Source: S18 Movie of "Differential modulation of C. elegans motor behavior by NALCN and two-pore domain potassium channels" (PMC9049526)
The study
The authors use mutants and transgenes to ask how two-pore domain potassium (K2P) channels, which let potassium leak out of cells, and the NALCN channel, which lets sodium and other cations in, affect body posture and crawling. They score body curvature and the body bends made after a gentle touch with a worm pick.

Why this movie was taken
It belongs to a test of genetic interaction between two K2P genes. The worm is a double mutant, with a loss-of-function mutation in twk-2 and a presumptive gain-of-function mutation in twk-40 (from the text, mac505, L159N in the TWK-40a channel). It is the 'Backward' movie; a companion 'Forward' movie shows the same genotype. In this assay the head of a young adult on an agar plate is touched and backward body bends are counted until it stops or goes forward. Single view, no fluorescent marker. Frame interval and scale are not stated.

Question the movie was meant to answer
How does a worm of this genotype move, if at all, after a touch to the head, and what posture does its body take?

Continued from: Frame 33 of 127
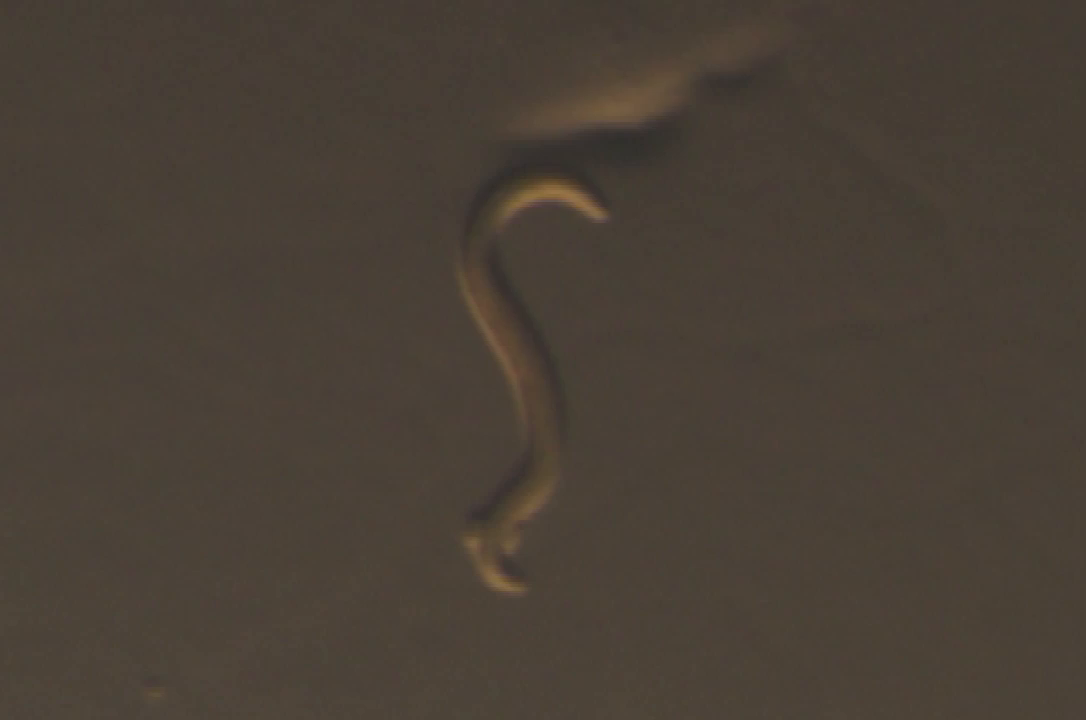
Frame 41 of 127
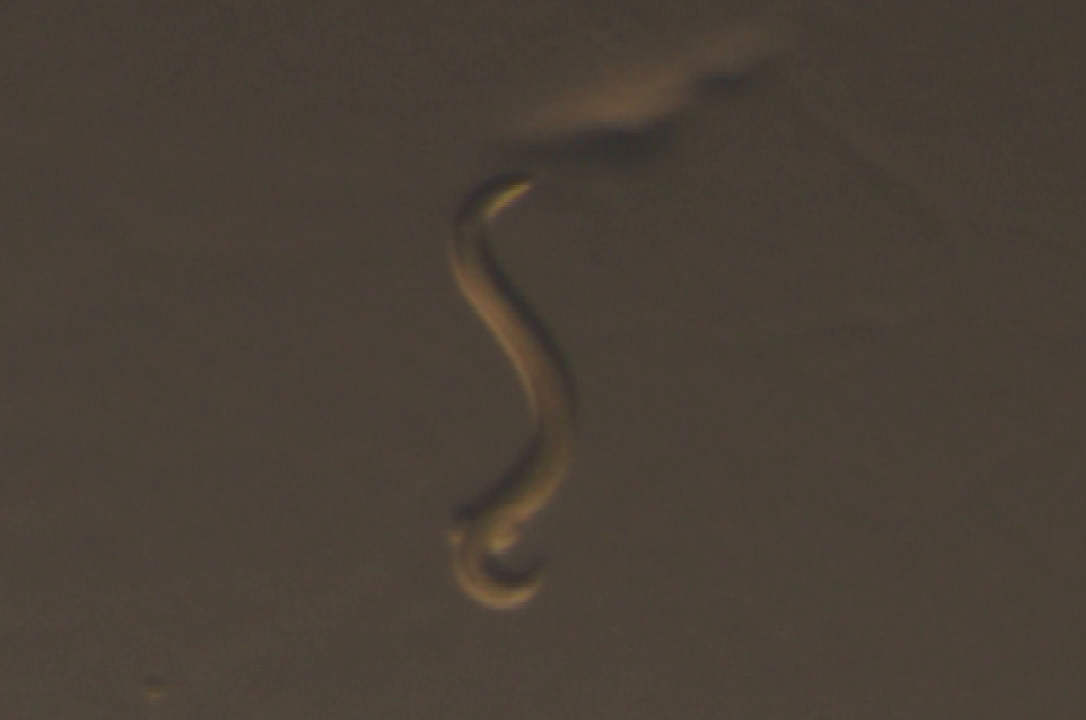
The worm sustains its reversal, and a bend is now being passed out through the head as a new one matures at the tail. The presumed head draws back in fairly even steps, by roughly a sixth of body length in all. It retraces the arc the body already occupied, so the tip changes from hooked to nearly straight simply because the anterior bend is running off its end; no separate head swing is needed. The tail hook lengthens into a rounded U around its own track, consistent with posterior A-type motor neurons holding one side contracted while each segment follows the last. The mid-body bend keeps its depth as it moves headward along the body, so wave amplitude is not failing toward the front.

Muscle and A-type output thus appear coordinated along the body despite the presumed TWK-40 leak, though absolute speed cannot be judged without a time base. The worm retreats without contact. The relief mark beyond its head stays in place and is fading; it was not visible before the pick came down, so it is most likely a dent pressed into the agar. That makes a real touch near the head more likely, though contact itself was hidden.

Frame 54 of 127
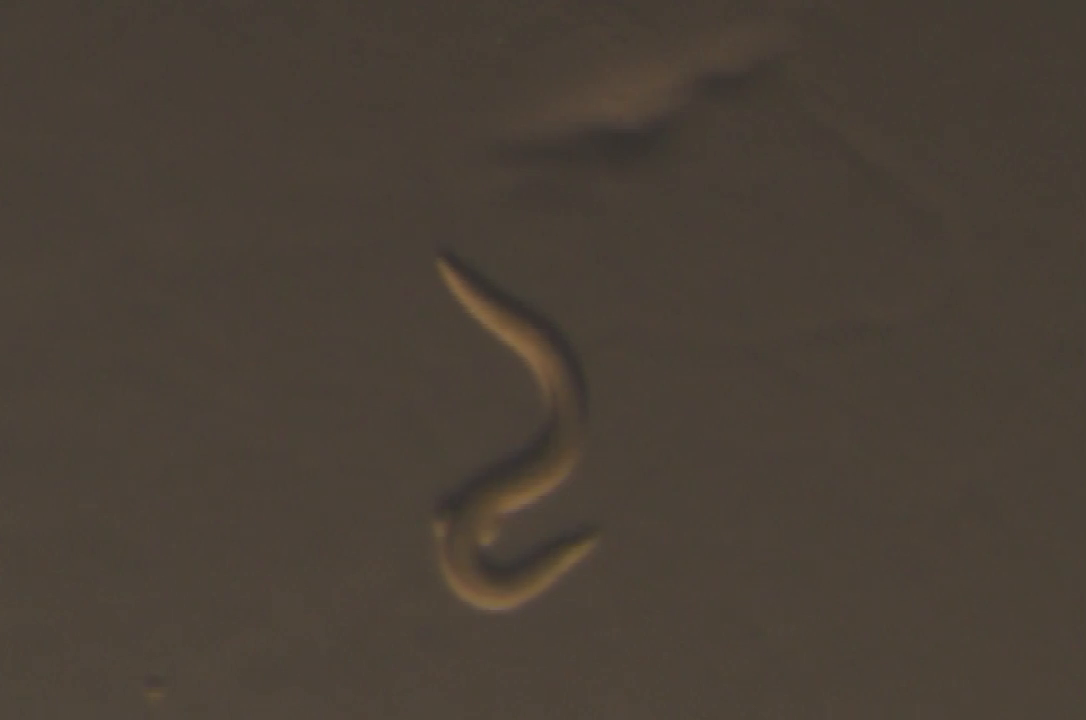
The worm continues its reversal without renewed contact and completes roughly one half-wave: the old anterior bend has run off the head, leaving a deeper mid-body bend and a full U behind it. The head tip moves by about a fifth to a quarter of body length, but only about an eighth of the body slips past the granular clumps beside the U; much of the rest is the head uncurling. Both remaining bends stay nearly fixed on the agar, so contraction is still passing headward along the body. The slip is brisk at first and falls to less than half that pace from about frame 49, so backward drive may already be weakening.

The tail now extends straight out of the U instead of continuing its curl. Muscle inside the hook is probably relaxing there, perhaps as the next, opposite bend begins, though that bend is not yet visible.

As the head uncurled, its tip came to lie slightly outside the old arc, so head muscle activity or slip probably contributes now. The sustained depth of the bends argues against severe muscle flaccidity in this double mutant.

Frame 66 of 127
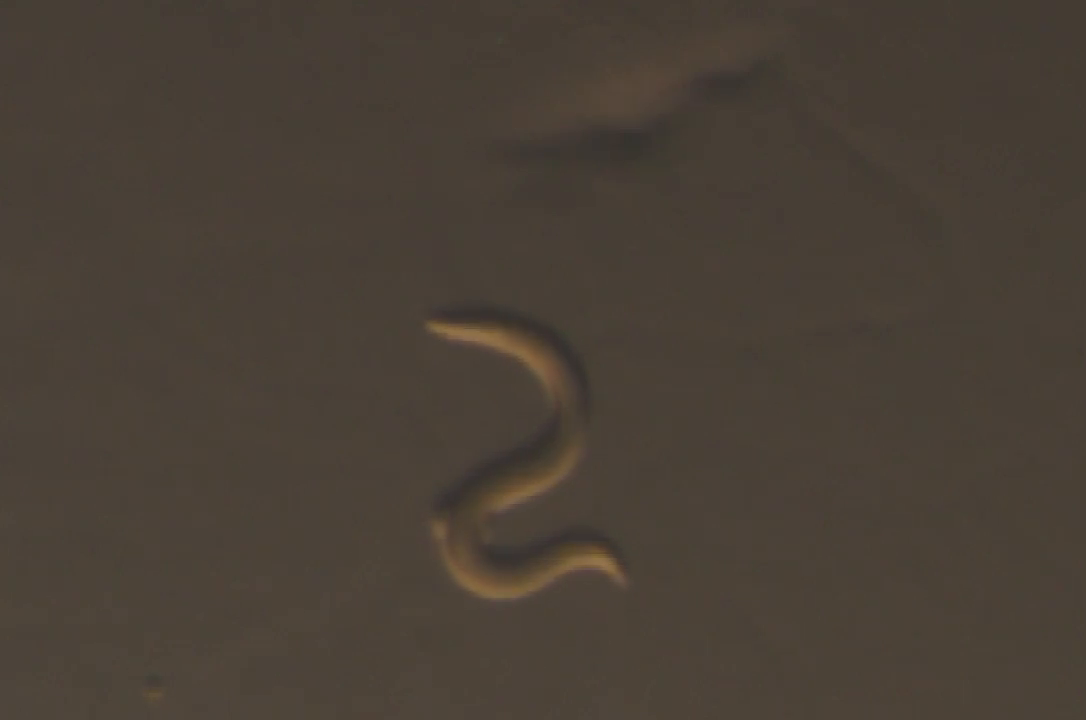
The worm's retreat has slowed to roughly a quarter of its early pace, while muscle at both ends goes on bending. The tail, straight at the last note, first flattens and then turns into a small hook opposite to the U in front of it. This is the next bend I had tentatively predicted. Posterior A-type motor neurons have probably switched sides, with D-type neurons relaxing the inside of the U, so the alternation persists.

The head meanwhile sweeps toward the inside of the mid-body bend, extending that bend forward into a broad C. Its tip moves across the old track rather than back along it, and the bends stay fixed on the agar with only a few hundredths of a body length of slip. Head or neck muscle on that side is therefore probably contracting, rather than the head simply being drawn through a standing bend.

The tail's movement slows in the last steps while the head sweeps on steadily. The reversal may be winding down; in wild type a deep head bend often precedes a turn, but no turn or forward run has begun here.

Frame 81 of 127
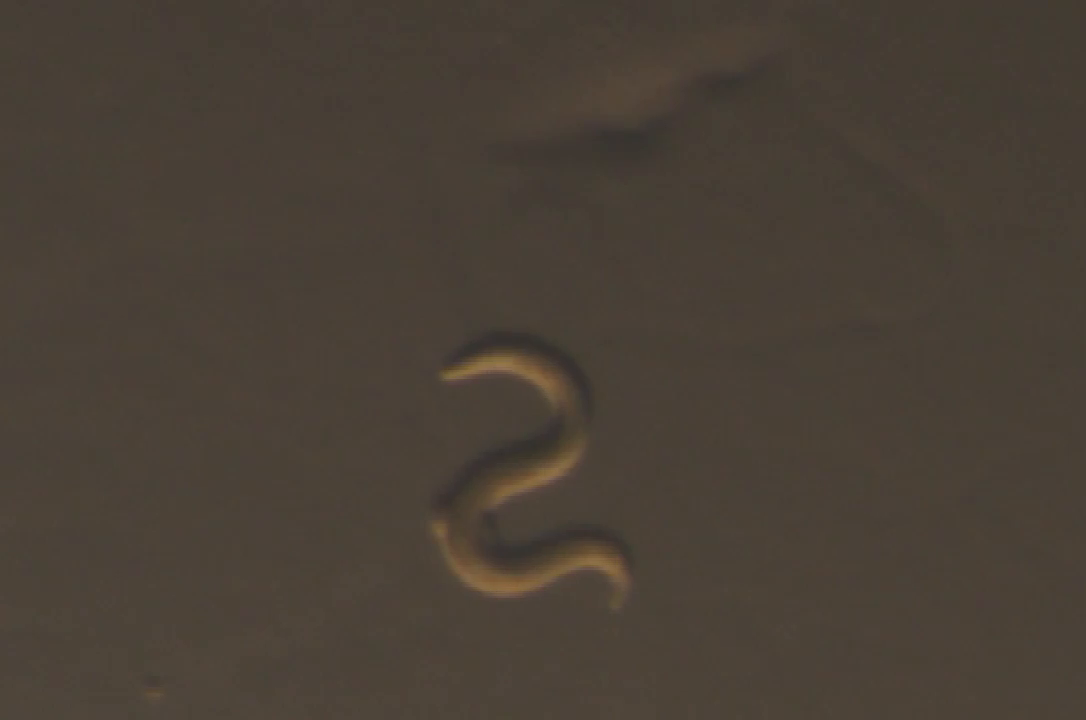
The worm's reversal goes on only slowly, while muscle at both ends keeps bending. The head curls further toward the inside of the anterior C, its tip moving about a tenth of body length before nearly stopping in the last steps, while the tail hook deepens more gradually and curls back beneath itself. The U between them hardly moves on the agar, and a small protrusion on its outer side keeps its place. This is not part of the body: it is one of the granular clumps the tail parted on its way back, now pressed against the worm. About four hundredths of the body length slips tailward past it, so the mid-body has not stopped, and both bends still shift a little toward the head along the body.

Muscle on the inside of both curves is probably still shortening, but with so slow a wave between them it gives little thrust. Backward command drive may be fading, as it also does when wild-type reversals end; TWK-40 potassium leak could hasten this, though that is a guess. The deep head curl might prepare a turn, but none has begun.

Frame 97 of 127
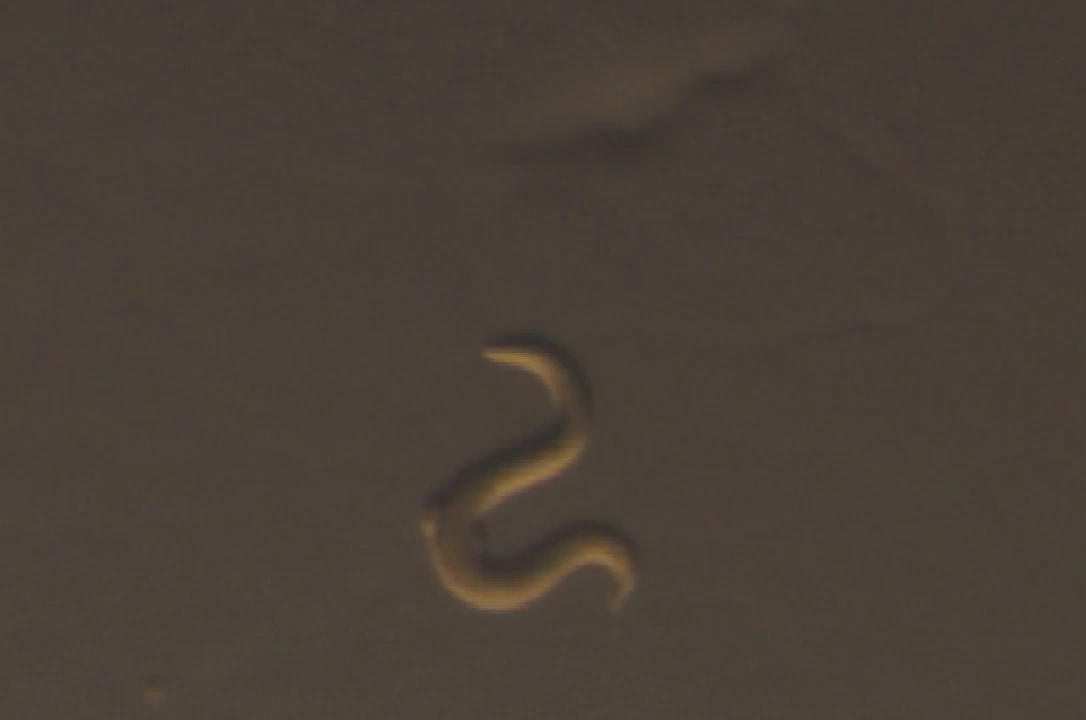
The worm's slow backward slip continues, and its head now joins it, weakly at first and faster in the later steps. The presumed head, almost still initially, draws back along the anterior C by roughly a twelfth of body length, shortening the arc ahead of the anterior bend while that bend stays near its place on the agar. About six hundredths of the body length slips past the clump beside the U, hardly faster than before. The U swells outward, pushing the clump ahead of it, and the tail hook rounds slightly, yet the tail tip hardly advances. Posterior bends are therefore taking up much of the withdrawn body, so the wave gives little net travel.

A-type motor neurons are probably still driving the muscle, since the anterior and mid-body bends keep moving headward along the body. With the head withdrawing along its own arc, preparation for a turn now looks less likely. Any TWK-40 potassium leak still permits deep bends and continued retreat without visible touch.

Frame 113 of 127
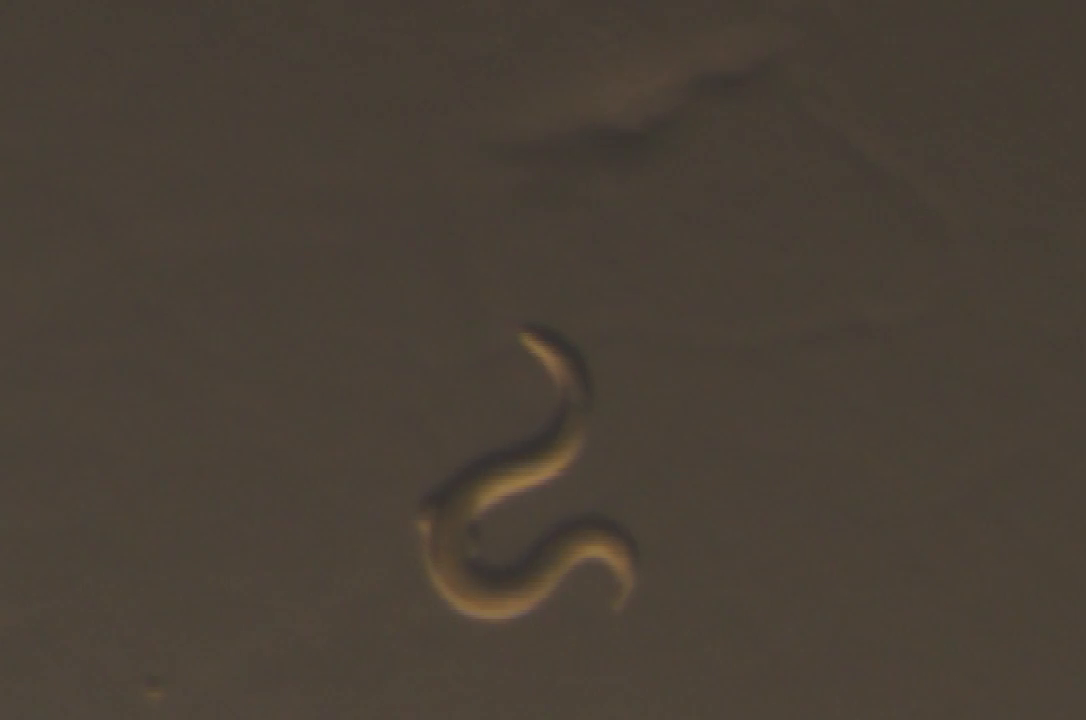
The worm goes on withdrawing its presumed head slowly, but its tail still does not travel, so the front half retreats without carrying the whole animal backward. The head tip moves in small, fairly even steps, about a fifteenth of body length in all, and the anterior C shortens and opens. Muscle inside the C is probably relaxing: the tip ends slightly outside its old track, so uncurling adds to the pull-back. The mid-body U bulges a little farther outward and takes up most of the withdrawn body, while the tail hook keeps its depth and place and starts no new bend.

The body slips tailward past the clump beside the U by about four hundredths of its length, and the boundary between the C and the U moves headward along the body while the one between the U and the tail hook stays put. Anterior and mid-body motor neurons therefore still seem to pass activity forward, but no new alternation comes from the tail. Extra TWK-40 leak might cause that, but so might ordinary slowing. A motionless hook need not mean silent A-type neurons: steady contraction, passive stiffness or agar friction could each hold it.

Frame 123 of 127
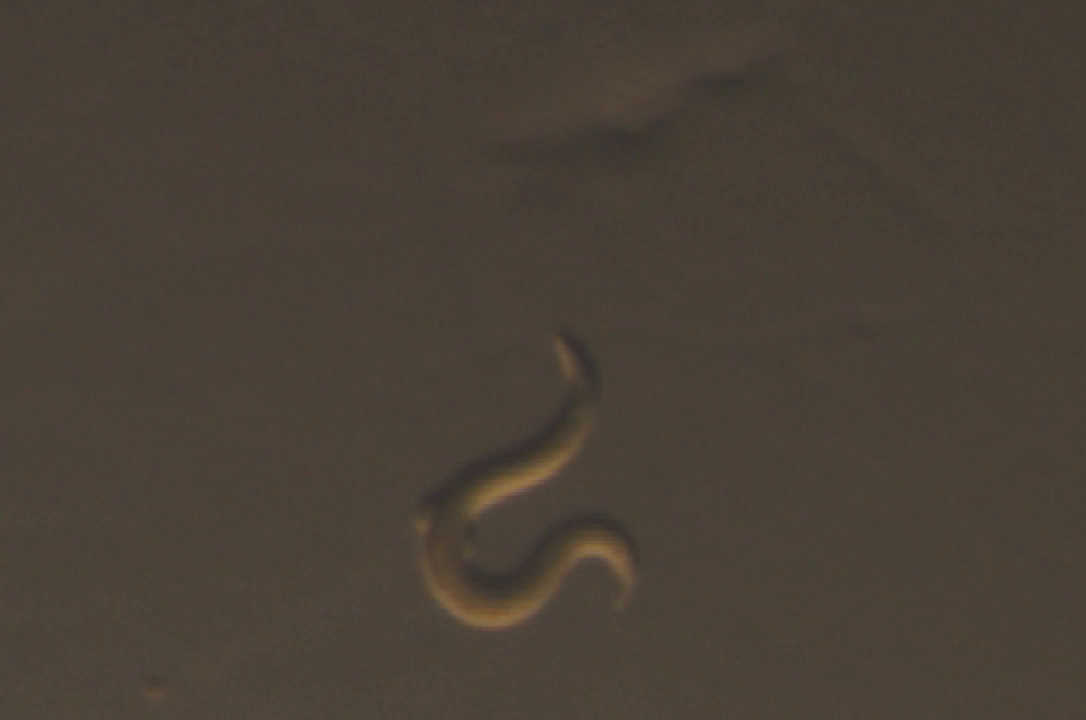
The worm keeps uncurling its head and drawing it slightly backward, but the tail still does not travel, so this movement adds almost no backward progress. The head tip shifts by about a twentieth of body length, partly along the body and partly outward across its old track. The anterior C opens, which simple withdrawal along a fixed arc would not produce. Muscle inside the C is probably relaxing, or the opposite side is contracting. The mid-body U bulges a little further, taking up the roughly three hundredths of body length that slip back into it, while the tail hook keeps its shape and starts no new bend.

The reversal seems to have lost its alternating tail-to-head rhythm without switching to forward crawling, although the anterior bends still creep headward along the body. TWK-40 leak reducing rhythmic drive while bends persist is possible, but a normal reversal winding down could look the same.

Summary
In wild-type *C. elegans*, head touch excites backward command interneurons such as AVA. These recruit A-type motor neurons, whose alternating muscle contractions send bends from tail to head. Potassium leak opposes this excitation and NALCN supports it.

This worm's body lay bent but still through frame 16; only its presumed head moved (6–16), leaning inward and reaching out before the pick overlapped it at 16. Displacement by the pick could explain most changes at 16–24. By 26 the worm was withdrawing with the pick still down, and from 31 it continued with the pick clear. A new tail bend formed (31–41), and by 54 roughly one half-wave had passed.

Granular clumps on the agar, which the tail parted at 26–31, show how much body slips past. The body ahead of them falls from about 0.88 of its length at 33 to 0.69 at 49, 0.62 at 66 and 0.45 at 123. Retreat therefore slowed from about 49 to roughly a quarter of its early pace, but never quite stopped. One more tail bend formed (60–81). After 81 the tail tip stayed put, and the swelling mid-body U absorbed most of the length drawn back from the head. Frames 124–127 repeat 123, so the final stillness is not rest.

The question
After a head touch, this double mutant reverses under its own power (26–54, most convincingly 31–54), then slows greatly. It makes only one to two backward half-waves and starts no forward run or turn. Its posture is sinuous, with deep alternating bends (66, 123), not straight or flaccid.

The paper's wild-type backward movie repeats its wave about every 40 frames, passes about five half-waves and then coils into a turn. If the frame rates match, as the same pattern of repeated frames suggests, this worm's first half-wave (about 27 frames) is slower than wild type's 20, and the later creep far slower. Its bends are at least as deep as wild type's. The twk-40 loss-of-function worm keeps passing deep bends for much longer.

The movie answers the question partly. A fading dent in the agar shows that the pick probably pressed the surface beside the head, but contact itself is hidden, the head is identified from the assay and direction of retreat, and absolute speed is unknown. One worm without either single mutant in the same assay cannot show whether losing TWK-2 relieves, worsens or leaves unchanged the effect of TWK-40 activation.

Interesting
1. Deep bends persist while propagation slows (49–123). In other work, worms lacking all premotor interneurons still bend, with increased curvature, but their bends do not propagate in order and they barely travel, while A-type neurons can oscillate on their own [PMC5780044]. Weak AVA drive through TWK-40 leak could therefore leave depth intact and slow the wave. The dissociation is clear here; its cause is a guess, since agar friction or a normal ending could contribute. Timed curvature maps of all genotypes, with calcium imaging of AVA, A-type neurons and muscle, would test it.

2. Retreat begins at 24–26, some eight to ten frames after the pick overlaps the head and before it lifts at 28. Removal of force is thus not needed; slow recruitment of command neurons, or firm contact only as the pick slid, could explain the delay. Confidence is low because contact is unseen. Calibrated force steps with touch-neuron and AVA imaging would separate these.

3. The head moves while the body is still (6–16) and curls while the body creeps (66–81). Head circuits may be less silenced than body circuits. Confidence is moderate for the movement, low for the cause. Cell-specific TWK-40 activation or rescue of TWK-2, scored for head and body bending separately, would test it.

